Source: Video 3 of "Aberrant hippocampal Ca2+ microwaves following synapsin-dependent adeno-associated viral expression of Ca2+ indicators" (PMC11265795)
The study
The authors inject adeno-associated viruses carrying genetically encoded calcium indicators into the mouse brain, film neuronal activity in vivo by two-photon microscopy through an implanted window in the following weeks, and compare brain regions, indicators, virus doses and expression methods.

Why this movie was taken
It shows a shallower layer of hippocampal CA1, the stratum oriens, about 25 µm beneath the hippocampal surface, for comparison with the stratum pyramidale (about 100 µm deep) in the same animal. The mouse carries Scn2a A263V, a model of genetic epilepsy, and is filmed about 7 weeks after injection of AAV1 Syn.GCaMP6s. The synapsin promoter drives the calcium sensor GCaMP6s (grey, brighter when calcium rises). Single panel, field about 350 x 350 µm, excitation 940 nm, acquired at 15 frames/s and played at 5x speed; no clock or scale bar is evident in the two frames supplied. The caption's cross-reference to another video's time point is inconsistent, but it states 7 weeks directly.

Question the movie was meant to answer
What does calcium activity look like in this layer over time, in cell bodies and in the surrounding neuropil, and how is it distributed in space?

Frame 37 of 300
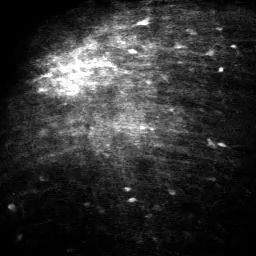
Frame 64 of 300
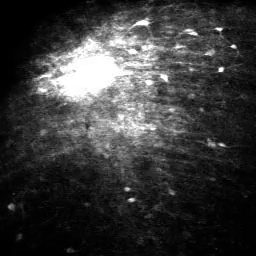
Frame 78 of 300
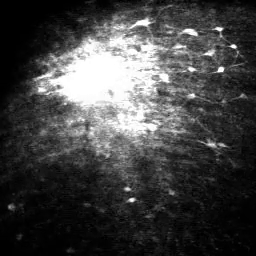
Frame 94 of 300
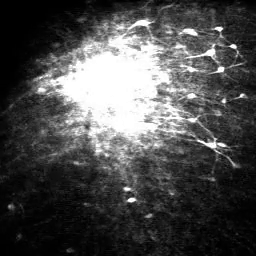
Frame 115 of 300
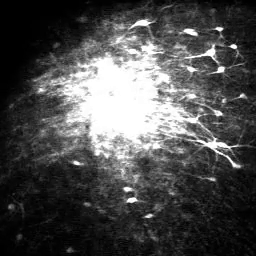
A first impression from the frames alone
The active territory traces an almost closed loop, like a slow rotating wave. Frames: activity starts near the edge (26-52), moves inward (77-120), shifts deeper (136-154), runs along the fibres (180-231), and turns outward to reach the margin beside its start (248-256). It always turns in the same sense. Established: excitable media with refractory tails can support rotating waves. Inference: one pivoting re-entrant wave would explain the stall, turn and return with a single mechanism, in place of separate recruitment episodes. One circuit cannot show true rotation, and anatomy or expression could set the path.

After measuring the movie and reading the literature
Slow hippocampal calcium wave circles toward its start
In a mouse hippocampus made to express a calcium sensor, one slow wave of activity swept about three-quarters of the way round a pivot and lit the rim of its starting area a second time before fading, so it made a near-loop but was not shown to keep rotating.

Two limits come first. The decisive test, repeated events in this field, cannot be run: there is one event. And the test for a second front travelling deep into the starting zone came out mostly against it.

What is seen is a near-loop. Activity begins near the upper-left edge, sweeps right, turns down, runs back to the left and climbs the left flank. Onset times fan round a pivot from about frame 26 to 250. The bright territory travels 317 µm, turns 281° clockwise and ends 46 µm from its start. The circling order survives thresholds from 0.3 to 0.7, but with 8-52 frames of backtracking depending on pivot, and the sweep stalls midway. Drift is below one pixel.

The loop overlaps itself only at its rim. Of 3,975 first-lit pixels, 634 (16%) have two separated events. An ordered front climbs the flank and reaches the rim at frames 239-242, and fine rim texture brightens with it. Further in, the second rise is nearly simultaneous and fades steeply with distance. That fits a dying front, but equally fibres or scattered light from the flank.

Among five other movies, one closes a circuit: in Video 5, a wildtype mouse with a red indicator, sectors light clockwise round a dark gap and the starting sectors light again at frames 200-249. Activity is at or beyond the field edge for part of it, so continuity is inferred. Two make arcs without closing: Video 2 counter-clockwise and Video 6 after a collision. Two do not loop. Looping is therefore occasional, and its sense on screen varies.

I favour one incomplete re-entrant circuit, probably steered by tissue or expression (0.45), narrowly over a curved wave that merely ends beside its start (0.40). Mechanism, refractoriness and the nature of the weakly responding core are untested. Video 2's C-shaped territory, echoed in Video 4, shows that a fixed pattern can guide such waves.

The paper reports slow microwaves and their width and speed, but its text, three figures and checklist describe no looping or re-activation. Rotating and circling slow waves are known for spreading depolarization, as PMC7393358 reviews. What remains new is the circling path and rim re-activation in indicator-induced hippocampal microwaves. Onset maps from the authors' 20-40 minute recordings would settle whether it repeats.

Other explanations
1. Curved wave that ends beside its start, the interior second rise being fibres, neuropil spread or scattered light from the flank: 0.40. For: synchronous, distance-decaying second rise; C-shaped expression guides Video 2; Video 1 waves are straighter. Against: rim pixels show a full second event with in-focus texture.

2. Separate recruitments that abut: 0.10. For: the stall at frames 103-142; Videos 4 and 6 contain separate foci. Against: one continuous territory and circling onsets.

3. Artefact of drift, focus or display for the loop itself: 0.05. Sub-pixel drift argues against. It may explain the small field-wide late rise. The signal may be neuropil of a wave in deeper cell bodies; not testable here.

Seizure or spreading depolarization was not tested; the paper argues against both. The start zone falls as much as about 85 grey levels below its opening level, but it was already bright at frame 1, so post-wave depression is not established.

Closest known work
PMC11265795 (source, opened): the same waves; size, rate and speed but not path shape.

PMC7393358 (opened): nearest in idea. It cites radial, spiral and reverberating spreading depolarization in gyrencephalic brain (Santos 2014) and depolarizations circling an ischaemic core in rodents (Kumagai), and saw no re-entering or spiralling waves in its own mouse cortex. Same: slow waves shaped by refractoriness and anatomy. Differs: spreading depolarization, cortex, millimetre scale.

PMC5784157 (opened): slow calcium wave accompanying a moving source in epileptic hippocampus in vitro; about 0.01 m/s, hundreds of times faster; cites cardiac spirals only by analogy.

PMC10998915 (search listing only): GCaMP6s in dentate gyrus causes seizures; no wave geometry in the excerpt.

Left as new: the circling path and rim re-activation of indicator-induced hippocampal microwaves, as far as these limited searches show.

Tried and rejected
Dropped from my first draft: that the second onset moves progressively into the start zone (it is nearly synchronous inside) and that ring order has no backtracking (depends on smoothing and pivot). Centre-of-mass time maps gave no clean pivot. The automatic ring scan did not recover the arc's full span in Video 2 or the loop in Video 5; those were measured separately on a fixed ring and by sector. Its nominal hits in Videos 1, 4 and 5 have one step nearly as large as the span, meaning abutting events, and were rejected. A scan of Video 1 in three time windows found no loop. The texture test's flank control failed. Real speed is not fixed: Video 1 against Figure 1c gives by eye about 7.5 file frames per second, and Video 3's rate is unknown.

